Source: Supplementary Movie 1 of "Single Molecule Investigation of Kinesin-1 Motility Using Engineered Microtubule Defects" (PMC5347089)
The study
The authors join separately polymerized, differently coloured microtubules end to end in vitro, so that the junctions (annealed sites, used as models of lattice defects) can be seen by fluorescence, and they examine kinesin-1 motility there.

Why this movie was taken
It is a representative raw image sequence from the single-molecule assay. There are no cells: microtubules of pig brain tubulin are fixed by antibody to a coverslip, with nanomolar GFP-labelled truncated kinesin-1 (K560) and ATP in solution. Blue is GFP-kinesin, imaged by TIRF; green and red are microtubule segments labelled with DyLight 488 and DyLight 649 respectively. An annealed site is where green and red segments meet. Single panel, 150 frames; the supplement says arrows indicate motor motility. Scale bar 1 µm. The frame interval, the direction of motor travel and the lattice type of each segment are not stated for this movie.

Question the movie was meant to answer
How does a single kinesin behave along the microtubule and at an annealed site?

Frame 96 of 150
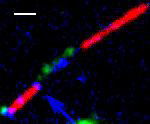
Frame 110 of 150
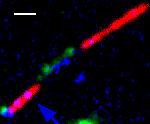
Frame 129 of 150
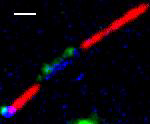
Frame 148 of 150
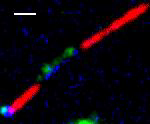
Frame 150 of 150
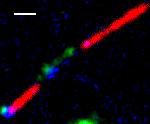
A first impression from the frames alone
A slow third motor may have crept toward the first annealed site and been held there for the rest of the movie. The notes treat these faint signals as separate events. Read in order, they form one plausible track. A weak GFP spot sits well upstream at 90, lies nearer the joint at 94-96, is close to it by 103-107, and then shows repeatedly at almost the same place (115, 124, 129-137, 145, 150) without appearing beyond the joint. The bright spot at 150 may be the same motor re-brightening, not a new landing. If so, the site that the marked walker passed with little delay held another motor for over 40 frames. That would mean different outcomes at one joint, as expected if passage depends on which protofilament a motor uses (inference). The signal is intermittent and small reversals are within localization error, so serial landings at one place fit too.

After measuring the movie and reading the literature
Faint slow kinesin signal lingers before the joint
A faint, flickering motor signal shifts slowly along one microtubule and then lingers about 0.4 µm short of a joint, but in this single case we cannot tell one motor from several landing in turn, nor show that the joint stopped it.

What cannot be shown comes first. This is one faint signal on one microtubule, in one of two movies. The overlay is compressed, so neither single-fluorophore brightness nor an unbroken track can be tested, and landings in turn at three fixed places are not statistically excluded (p = 0.054).

The first reader joined faint GFP flashes on the longer red segment into one story: a third kinesin creeps to the first annealed joint and is held there. My kymograph confirms part of it. In 18 events between frames 81 and 112, position advances from about 2.6 to 3.2 µm at 0.021 ± 0.004 µm per frame. The order survives a search over windows (p = 0.01), and is not seen before frame 80 or farther up the segment by the path test. The signal lies on the microtubule axis, red is constant, and no off-axis frame of 70 crosses threshold. Afterwards 21 events cluster around 3.28 µm with no significant drift. A creep-then-hold description fits better than two fixed places.

Several measurements count against one held motor. Signal is above threshold in 35 of 69 frames, 18 of 41 in the hold, and 5 frames have two or three peaks. It is much dimmer than the marked walker; only 15 of 70 frames exceed the earlier background maximum. High rank order also appears in a small set of far-end flashes. The cluster lies about 0.4 µm before the red end, outside the paper's 225 nm bin, and three frames have signal beyond that end. Blue signal over green would mask a crossing.

Slow motion is also not special to this place: the marked walker slows to 0.014-0.028 µm per frame later on, and two other spots creep.

I favour a dim, slow motor or two that lingered on the lattice (45%), with serial landings close behind (40%). A hold caused by the joint is about 5%. Which protofilament was used, and why the signal stayed, are untested.

The source paper does not describe this signal (Figs 1, 4, 5, S3). It does report motors pausing away from joints, and both passage and loss at one site. Stuck kinesins at obstacles and slow or inactive ones without obstacles are known. Movie 2 has no counterpart, but is a weak test. At most this is one more, uncertain, example of known behaviour.

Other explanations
1. Serial landings, or several dim motors, at two or more places. About 40%. For: three-place simulation not rejected, 5 multi-peak frames, gaps, 2-4 nM motor in solution (Methods), another repeat-flash place at about 1.9 µm. Against: it must happen by chance in walking order; two places alone fit poorly.
2. One motor held by the joint on a bad protofilament (first reader). About 5%. For: most signal stays on the near side. Against: about 0.4 µm offset, three frames with signal past the red end, slow motors elsewhere, one case, no protofilament data; blue signal on green would hide a crossing.
3. A local obstacle (hidden damage, antibody, same-colour joint) at 3.2-3.3 µm. About 6%. For: the paper admits unseen same-colour sites; red has a local peak there. Against: the marked walker passed.
4. Compression, display or crosstalk only. About 4%. For: block artefacts, display change near 28-31, high rank order also at the far end. Against: red constant, 0/70 off-axis frames.

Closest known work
Nearest: PMC5347089 (source, opened). Same assay; pausing away from annealed sites, no preference for them, mixed pass/loss at a site. Left as new: only this one unreported faint signal, not a new behaviour.
PMC6783262 (passages opened): kinesins pause, often permanently, at quantum-dot obstacles; differs in using deliberate bulky obstacles.
PMC6139881 (passages opened): inactive or slow kinesin-1 even at low density; differs as a model of other data with mean inactive time 0.12 s.
PMC3416812, PMC4726810: search entries only, not opened. Liang et al. 2016: cited in PMC6783262, no open copy found.

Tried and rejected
Pure noise: unlikely. Red fluctuation: red constant. Shared frame-rate change: at 110-119 the walker runs at 0.104 µm/frame while this signal is nearly still. One fixed place throughout: worse fit. Two-place serial landing: 0 of 1,000. Not rejected: three-place serial landing (0.054). Given little weight: signal along my own fitted path beats shuffles, because the path came from the same data. Discarded: the "0 of 70 frames above baseline maximum" line in a check, because that baseline includes the walker at 46-47; I used 48-80 from a check instead. My first report put one motor at 55% and did not include the three-place test or the signal past the red end.

